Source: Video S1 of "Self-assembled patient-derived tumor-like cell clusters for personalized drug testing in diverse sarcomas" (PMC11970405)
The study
The authors develop a culture model made from fresh soft tissue sarcoma samples of patients, in a medium without Matrigel or serum, compare it with the original tumours, and test it for personalized drug testing.

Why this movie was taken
It is part of the basic description of how the cultures behave after seeding. Patient tissue was minced, digested with collagenase, passed through a 40 µm filter and seeded as dissociated primary cells (protocol density 10^5 cells/cm2) in multi-well plates, at 37°C and 5% CO2. The medium contains EGF, FGF and the ROCK inhibitor Y-27632; culture surfaces were modified with hydrophobic material. No drug treatment is mentioned. Imaging was on a high-content system; the frames look like greyscale transmitted light, with no fluorescent marker mentioned. One field, with black bars at the sides. Cell types are not labelled, and the sarcoma subtype, frame interval, total duration and scale are not given.

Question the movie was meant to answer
What do dissociated primary sarcoma cells do over time after seeding in this medium, and how does their arrangement change, if at all?

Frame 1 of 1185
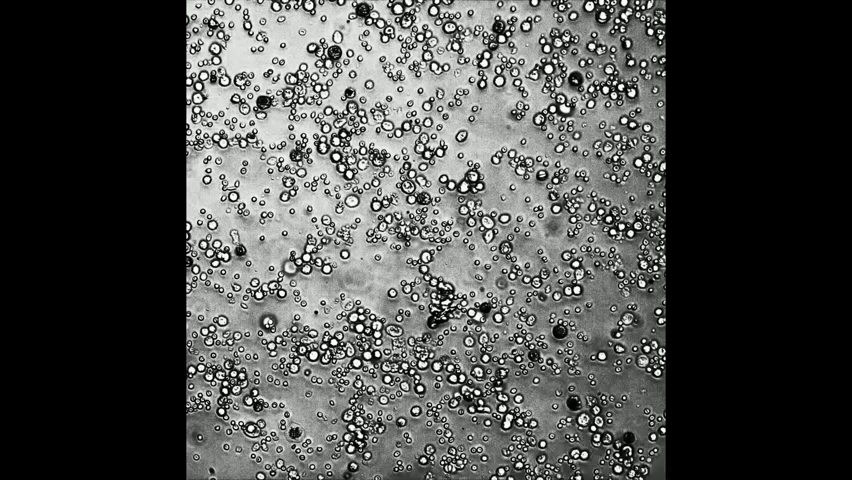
Dissociated tumour cells have lost their tissue here and must find new anchorage, find each other, or die. A soft tissue sarcoma mixes malignant mesenchymal cells with fibroblasts, macrophages, lymphocytes, endothelium and blood cells in a collagen-rich matrix. Collagenase has cut that matrix away, so integrin signalling and cell tension have largely collapsed, and nearly every cell here is round, with almost no spread or spindle-shaped bodies.

The population is clearly mixed. The abundant small, uniform discs are probably red cells and perhaps lymphocytes; the larger, bright-rimmed spheres are likelier tumour cells, stromal cells or macrophages, though shape alone cannot identify them. Dark, granular bodies may be dying or pigment-laden cells, and the dense irregular clump near the centre may be incompletely dissociated tissue or debris.

Many cells already touch in short chains and loose clusters, but their outlines stay separate, so settling at high density could explain this without true adhesion.

EGF and FGF supply survival and growth signals, while Y-27632 blocks ROCK, limiting the actomyosin contraction that drives blebbing and death after dissociation. Without serum or Matrigel, a hydrophobic surface probably offers little foothold. The movie therefore asks whether cells stay dispersed, spread on the substrate, or migrate and bind one another into multicellular structures.

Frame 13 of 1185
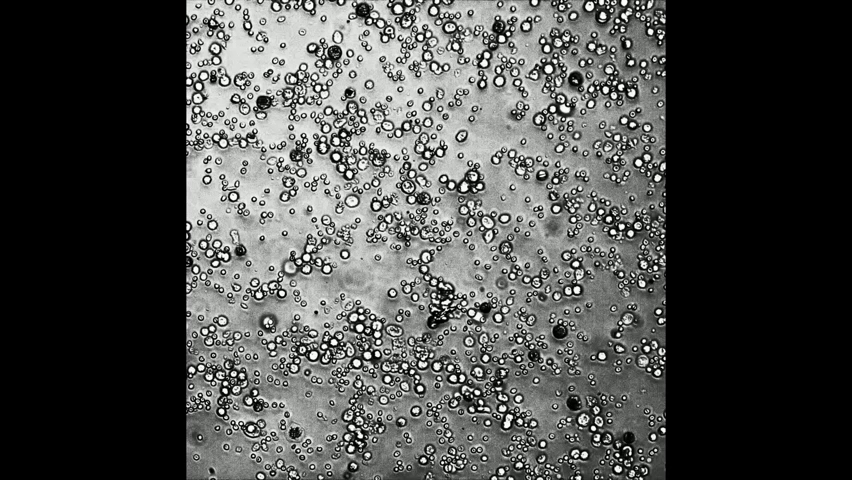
The culture did not visibly change over this interval. The cells keep the same neighbours and rounded outlines, and none has spread, divided, burst or joined another. Even the small, loose discs, which should be the easiest to displace by medium flow or a crawling neighbour, stay in place, as do the dense central clump and the dark granular cells.

If real time passed, most cells have already settled, and any rebuilding of adhesions or a motile cytoskeleton has not yet moved them. However, the match is so close that these frames may show a single held time point, so this stillness cannot be read as a lag phase or as firm attachment. The existing chains and clusters therefore remain a baseline, still explained well enough by dense settling.

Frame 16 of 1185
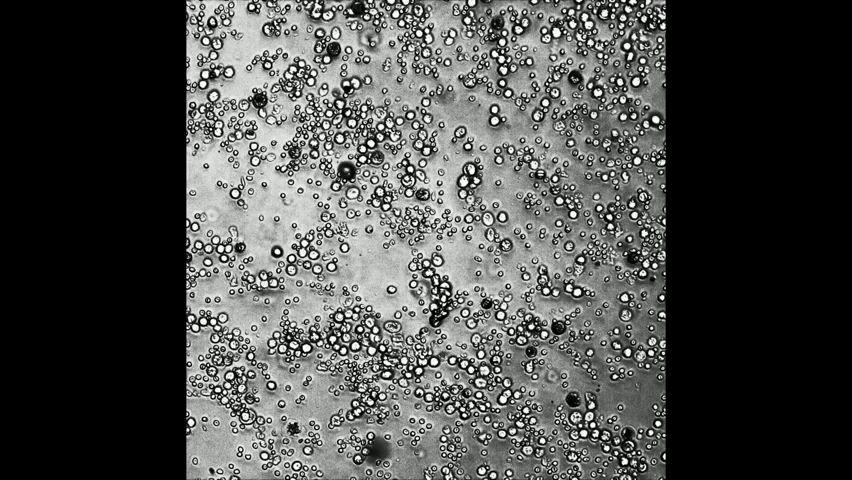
The cells are now shown to be loosely held and still settling, rather than anchored. Between one frame and the next, many small discs and medium spheres change neighbours, and the chain along the left side breaks up, while cells crowd into a band below the central clump. Those early contacts were therefore mostly not adhesions. The large dark granular cells and several big spheres stay almost in place, so this is not just a shift of the field.

The moved cells remain round, with no protrusions or spindle shapes, which favours passive displacement by sedimentation and convection over crawling, although the single step hides their paths. New out-of-focus dark spheres suggest that cells, or possibly lipid droplets, are still at other depths. The central clump is slimmer, probably having shed loosely attached cells, and a small group to its upper right looks tighter, which could be early adhesion or simple packing.

The earlier stillness was a held image, not a biological pause.

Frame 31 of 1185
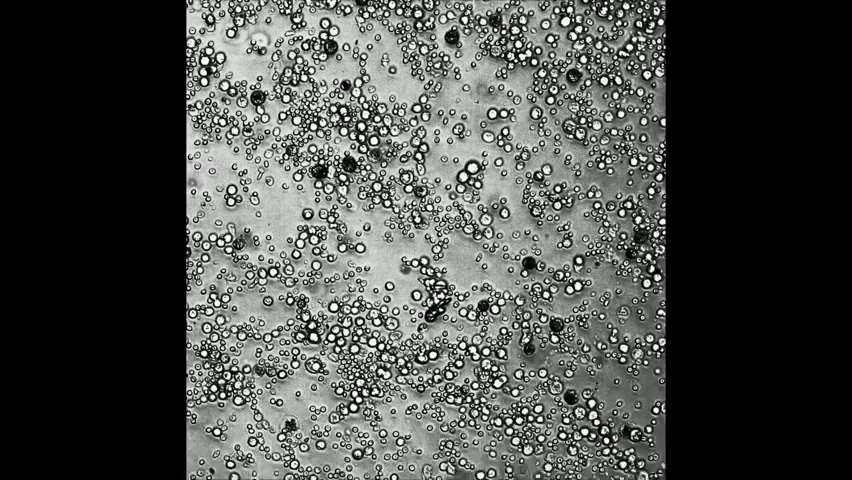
The culture is still settling, and more cells are reaching the bottom of the well. The image is again held for most of this interval and then jumps once. After the jump, small discs and medium spheres crowd the focal plane, while the chain-like band below the central clump has broken up. That band was therefore mostly passive crowding, not adhesion.

Several dark granular cells have come into focus. Where a smooth, blurred dark sphere lay in the upper left, two sharp, granular cells now sit, and the blurred sphere near the lower edge has gone. This suggests that such spheres were sinking cells rather than lipid droplets, which would tend to float, though the jump prevents tracking.

Heavier dark cells already on the bottom hold position while their smaller neighbours reshuffle, so weight or weak attachment may resist displacement. The paired large spheres above the clump remain together, a candidate adhesion. The clump itself keeps loosening. Most cells remain round, but toward the lower right, where a smooth dark sphere lay, there is now a smaller dark core with a ragged edge. It could be a first cell flattening onto the substrate, or a second cell lying against it.

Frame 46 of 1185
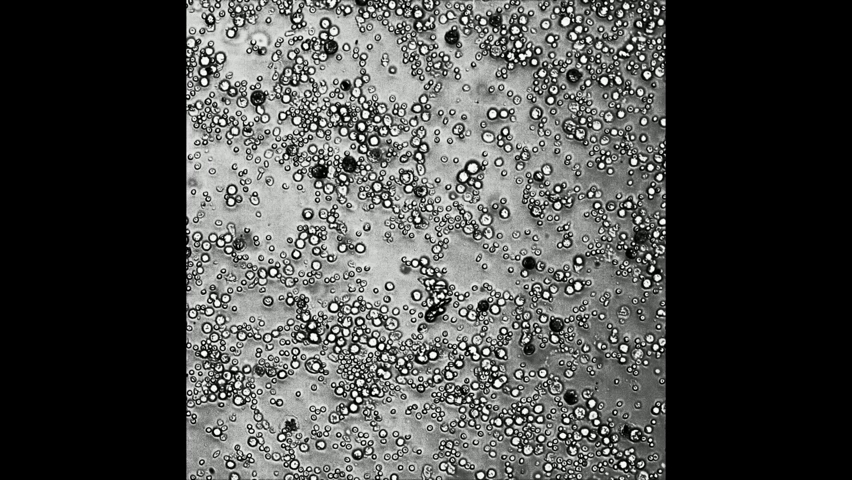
The culture shows no biological change over this interval. Every cell keeps its neighbours, outline and internal texture, including the small loose discs that changed places in both earlier steps. Because those discs were so mobile, such complete stillness almost certainly means the same time point is still being held, not that the cells have suddenly attached or that settling has finished.

This leaves the state of adhesion unresolved. The large paired spheres above the central clump remain in contact, but this adds no support for a bond, since they have not been tested by any new movement around them. The ragged-edged dark cell toward the lower right likewise keeps its outline, so whether it is flattening stays open. The other cells that can be judged remain rounded, and the culture is still best read as dissociated cells sedimented onto a poorly adhesive surface. The next real time step will show which contacts persist.

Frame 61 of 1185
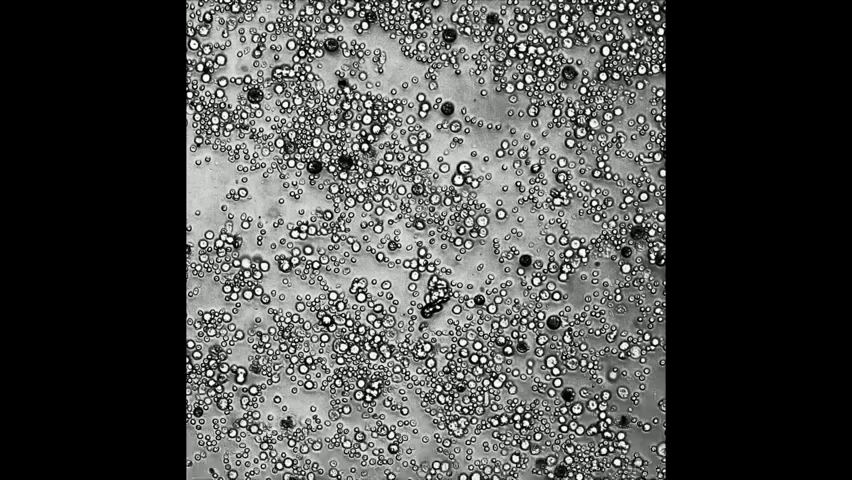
The culture goes through two real steps here, one early and one at the end, with a held image between them, and its cells now differ in how firmly they are held. Small discs still reshuffle and have become more numerous in focus, so settling continues. The crowded patch that forms below and to the left of the central clump after the first step has opened up by the second, so most contacts are still passive.

A dark, round cell newly in focus above the clump keeps its place through the second step, as earlier dark cells did, suggesting that landed heavy cells stay put. The large paired spheres stay together while turning slightly, and several spheres remain beside a dark granular cell toward the left. This strengthens the case for weak cell–cell adhesion, though weight could also explain it. A few compact groups with merging outlines have appeared lower down, as early aggregates or overlapping cells. The central clump's core persists, so its earlier loosening has not continued.

One dark cell toward the lower right now looks flattened: its small dark core is ringed by a thin, ragged skirt in both time points. It has probably begun to spread on a surface where nearly all the other cells stay round.

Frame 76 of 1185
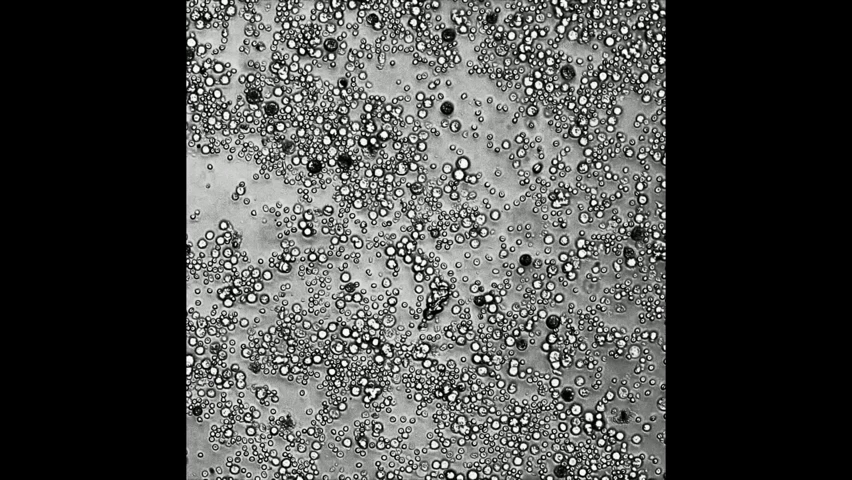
The culture takes one real step here, at the end of a held stretch, and the step tests which contacts can outlast the reshuffling. Small discs and many bright spheres again change neighbours, and a row of spheres to the left of the central clump breaks up, so those cells were barely bound. By contrast, the compact groups to the right of and below the clump keep their places and irregular, merged outlines. This favours early cell–cell adhesion or undissociated fragments over chance overlap.

The large pair stays in contact after turning again, consistent with a bond to each other and a weak hold on the substrate. Most dark granular cells hold position, and another appears in the upper left, so heavy cells are probably still landing.

Bright spheres now form a chain reaching the clump, but earlier chains dissolved, so this may be only passive crowding. The clump's lower end has thinned, through shedding, turning or a focus change, so its loosening may not have stopped after all.

The flattened dark cell toward the lower right widens its ragged skirt and puts out thin spikes, which passive settling would not produce. It is the clearest cell so far with an active cytoskeleton, probably a macrophage or stromal cell, though no marker identifies it.

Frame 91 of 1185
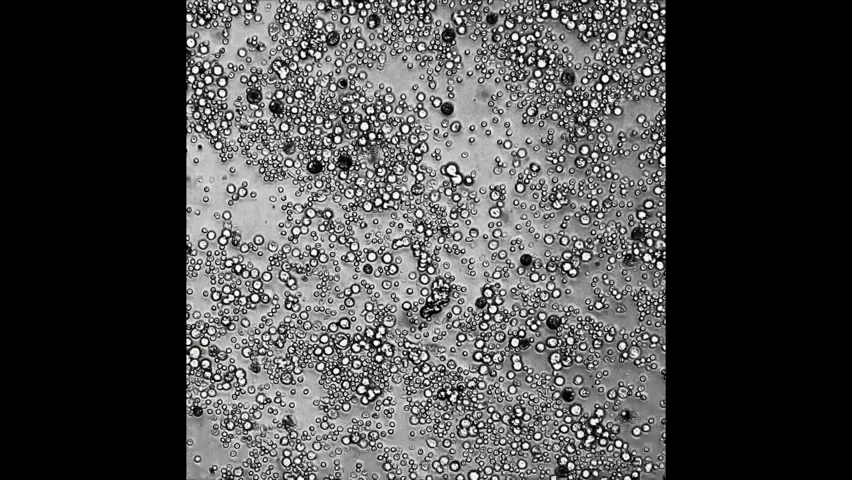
The culture takes one real step at the end of another held stretch, and a few contacts now look like true cell–cell adhesion while most remain passive. The large pair above the central clump turns again, but its cells now share a merged bright outline and stay joined to a neighbouring sphere. A few cells bound by re-formed adhesion molecules such as cadherins would probably tumble together like this, although overlap could also blur their border.

Compact groups to the right of and below the clump persist, and spheres near the lower right have drawn into a tighter cluster. By contrast, the bright chain reaching the clump loses most of its large spheres, leaving a narrow column of smaller cells, so it was mainly crowding. A short, elongated body beside it could be a touching doublet rather than a spreading cell.

The clump's lower end is thick again, so its earlier thinning was probably turning or focus, not shedding. Most dark granular cells hold position, with a few small shifts. The flattened cell toward the lower right keeps its broad ragged skirt, and near the right edge another dark cell turns from a compact sphere into a paler, granular patch, probably flattening too, although a focus change could add to this.

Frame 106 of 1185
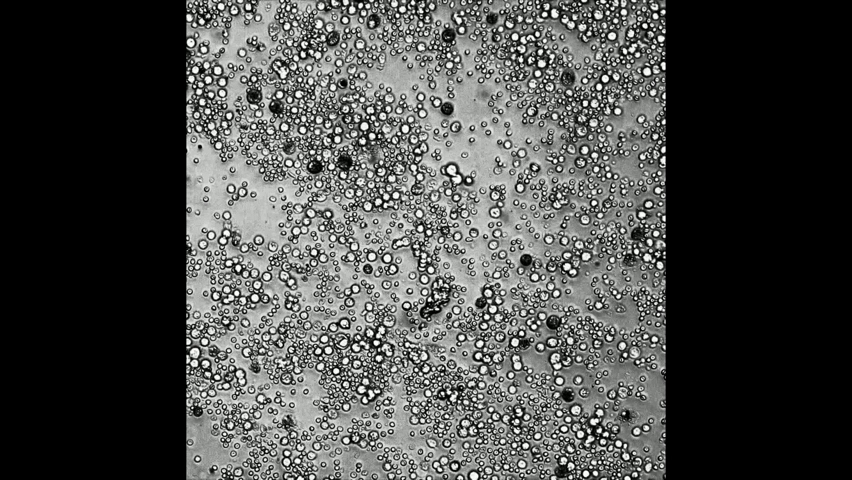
The culture shows no biological change over this interval. The small loose discs, which have changed neighbours at every real step so far, keep exactly the same positions, so the movie is almost certainly still holding one time point rather than showing cells that have attached.

The candidate adhesions therefore go untested. The large pair above the central clump and its neighbouring sphere, the compact groups to the right of and below the clump, and the tighter cluster near the lower right all persist, but so does every incidental contact around them. The short, elongated body beside the narrow column of cells also keeps its shape, so it cannot yet be told whether this is a doublet or a cell starting to spread. The two flattened dark cells, toward the lower right and near the right edge, are likewise unchanged. Nearly all other cells remain rounded, and the next real step must show which of these contacts hold when their neighbours move.

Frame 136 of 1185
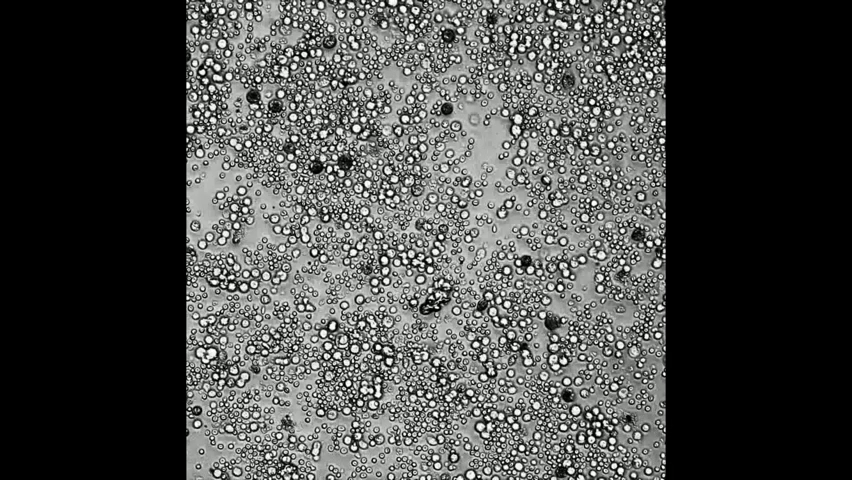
The culture goes through three real steps here, and most contacts still fail the test, so settling and passive reshuffling continue to dominate. Small discs and bright spheres keep changing neighbours and fill several bare areas, so the cells become more evenly spread. On the left, a compact patch that seemed to merge opens into a curved row of separate spheres. The lower-right cluster also persists only as looser, distinct cells, which weakens its case for adhesion.

The large pair first turns in place, then is probably the bright pair seen farther from the clump, toward the upper right. If so, its cells grip each other better than the substrate, although the jumps prevent certain tracking.

The narrow column above the clump breaks up and the elongated body beside it is no longer recognizable there, favouring a loose doublet over a spreading cell. Most dark granular cells and the clump's core hold position.

A few cells do the opposite and grip the substrate. The ragged-skirted dark cell toward the lower right stays flat while its fringe changes outline at each step. The granular cell near the right edge stays thin and pale and shifts downward, so it probably crawls, and some dark cells that seem to fade may be flattening rather than leaving focus.

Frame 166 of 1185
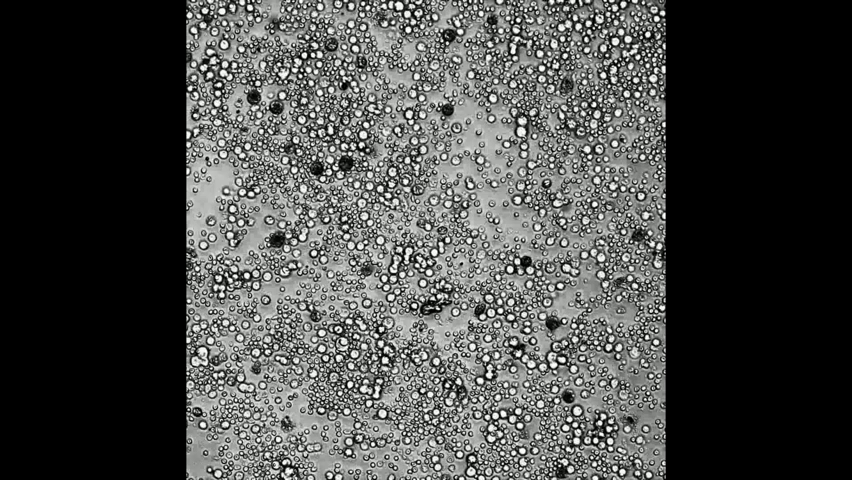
The culture takes one real step here, followed by a held image, and some neighbouring cells now regroup even as loose ones keep reshuffling. On the left, the curved row of spheres draws into a compact, irregular group, and spheres just above the central clump gather into a larger cluster with partly merged outlines. The lower-right cluster also tightens again, so the last note probably discounted it too soon. Weak cell–cell adhesion could gather cells this way on a poorly adhesive surface, but drift could crowd them too, and earlier groups have dissolved.

The bright pair toward the upper right stays together while shifting slightly, which strengthens the case for a bond. The central clump is slimmer and less compact, from turning or renewed shedding.

A large dark granular cell appears on the left and smaller dark ones in the upper left, while most established dark cells hold position, so settling probably continues. The flattened dark cell beside the lower-right cluster keeps its ragged fringe and sends thin strands outward, so a rare cell is anchored and extending processes while the majority stay round.

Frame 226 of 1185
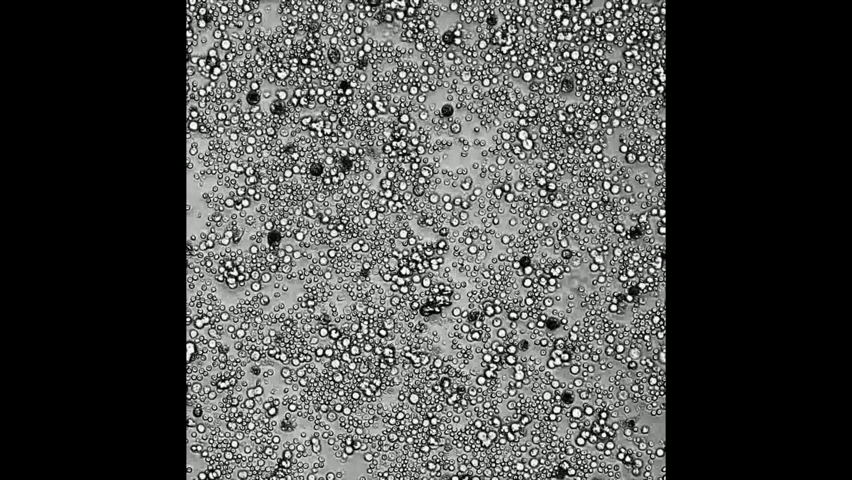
Larger cells are now gathering into groups that outlast repeated reshuffling, so cell–cell adhesion has become a better explanation than chance crowding. Through four real steps, the group on the left rearranges internally and ends as a tighter, rounder rosette. The cluster above the central clump thickens and approaches it, and the lower-right cluster persists despite changing shape. Small discs keep changing neighbours and fill bare areas, as expected if they are mostly non-adhesive blood cells.

The bright pair toward the upper right turns and its border blurs, while a merged group near the left edge shifts outward largely intact. These cells probably hold each other better than the substrate. Chance encounters may bring cells together, with re-formed cadherin-like contacts or leftover matrix retaining some.

Most dark granular cells stay put; the one on the left becomes oval, perhaps by turning, deforming or touching a neighbour. Beside it, a pale granular cell has drawn out into a slender spindle. Toward the lower right, the ragged dark cell shifts its core within its fringe and moves toward the neighbouring cluster, so it is crawling. These few adherent cells differ from the bright spheres, which gather without visible protrusions.

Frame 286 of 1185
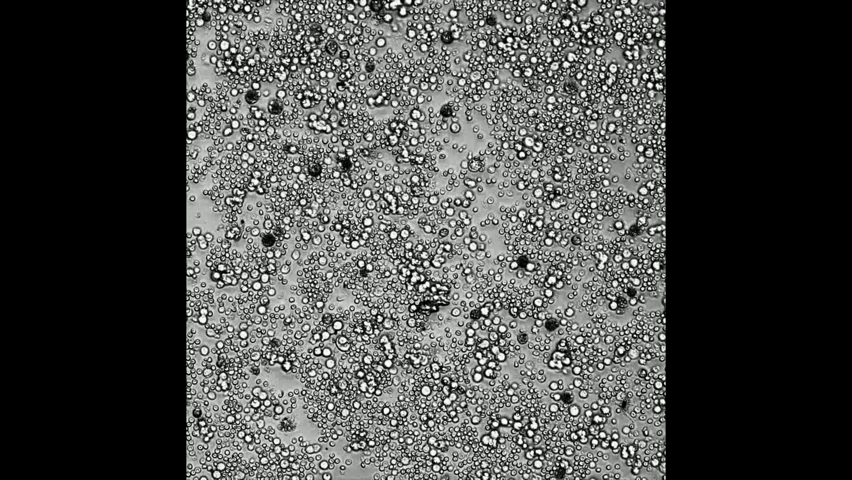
Larger cells are now tightening some of their contacts, not just collecting side by side. Over four real steps, spheres between the dark granular cells in the upper left draw into a compact body whose internal borders fade. Farther down on the left, a loose string contracts into short, irregular groups. Re-formed cadherin-like bonds probably enlarge each contact, perhaps helped by residual cortical tension despite Y-27632, though stacking could also blur borders.

The bright pair toward the upper right has gained neighbours, and the group to the right of the clump becomes a compact wedge, so small aggregates probably grow by capturing drifting cells. The cluster above the clump now touches it. Adhesion remains uneven: the left rosette shrinks and loosens, and the lower-right cluster spreads into chains. Small discs still reshuffle without clumping.

The oval dark cell on the left is round again, favouring turning or a passing contact over deformation. A few cells are plainly spread. The dark cell toward the lower right narrows into a tapered body, leaves the cluster's edge and trails a long thin process, so it is crawling. The pale spindle on the left lengthens into a fine tail, and discs leave a rounded bare patch around a faint curved body left of the clump, perhaps a thin cell lying flat.

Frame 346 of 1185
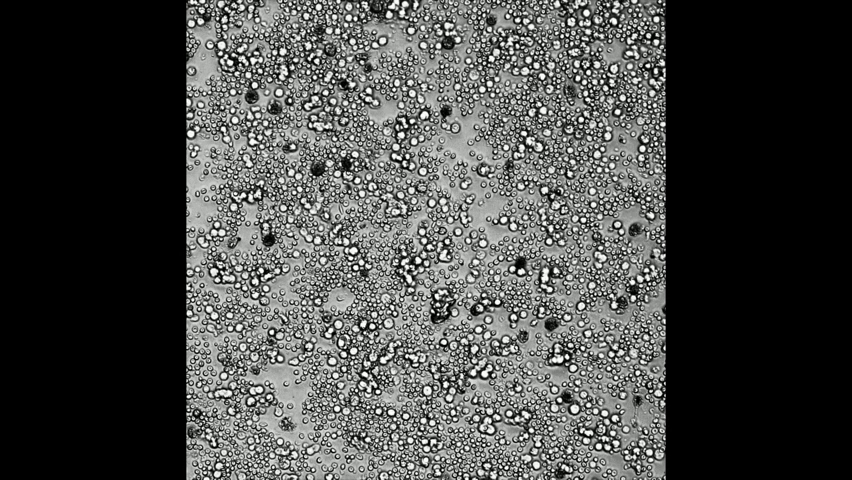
The larger cells are consolidating into smaller, tighter aggregates, while weaker bridges between them fail. Over four real steps, the central clump turns upright, rounds up and separates from the cluster above it, so that earlier contact was not a lasting fusion. The cluster becomes a branched body with partly merged borders. To the right of the clump, the broad group of spheres breaks into short, compact groups. Stronger cell–cell bonds, probably cadherin-like, may survive jostling that pulls loose contacts apart, although turning and overlap can also make groups look denser.

The wedge farther right and the merged group in the upper left persist, while small discs keep reshuffling without clumping.

A minority of cells behaves differently. The dark cell toward the lower right swings its long process round and moves on across bare substrate, so it holds and releases the surface as a crawling cell does. A macrophage or stromal cell is likeliest, but neither is marked. The spindle on the left shortens and thickens, as if drawing in its tail. The disc-free patch left of the clump is now sharply rounded, four to five discs across, with the curved body inside like a nucleus; a flattened cell could exclude discs this way, but no lamella is resolved.

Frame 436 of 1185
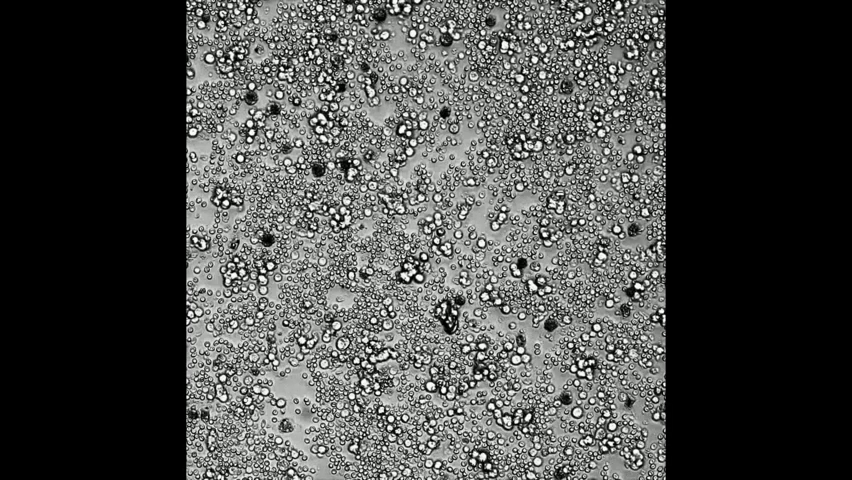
The larger cells are drawing their loose chains into compact aggregates, and these now last through repeated reshuffling. Over six real steps, the branched cluster above the central clump shortens into a rounded group early on and keeps that form, although its cells are still distinct at the end. On the left, a string and a looser group likewise become rosettes. Enlarging cell–cell contacts, probably cadherin-like, would favour this rounding on a poorly adhesive surface; fibroblasts compact in suspension as they regain N-cadherin [PMC7787963].

A dark round cell from the group right of the clump shifts toward it and ends touching its upper edge, while its bright neighbours move away. This looks like capture by the clump, and shows that not all dark cells are fixed by weight.

Small discs still reshuffle as mostly single cells. They keep avoiding the patch around the faint curved body, which strengthens the case for a thin, spread cell there, though no cell edge is resolved. The dark cell toward the lower right repeatedly extends one or two thin processes, draws them in and turns, staying within the same bare area. The granular spindle on the left has become a short, stubby body, so it may be losing its grip.

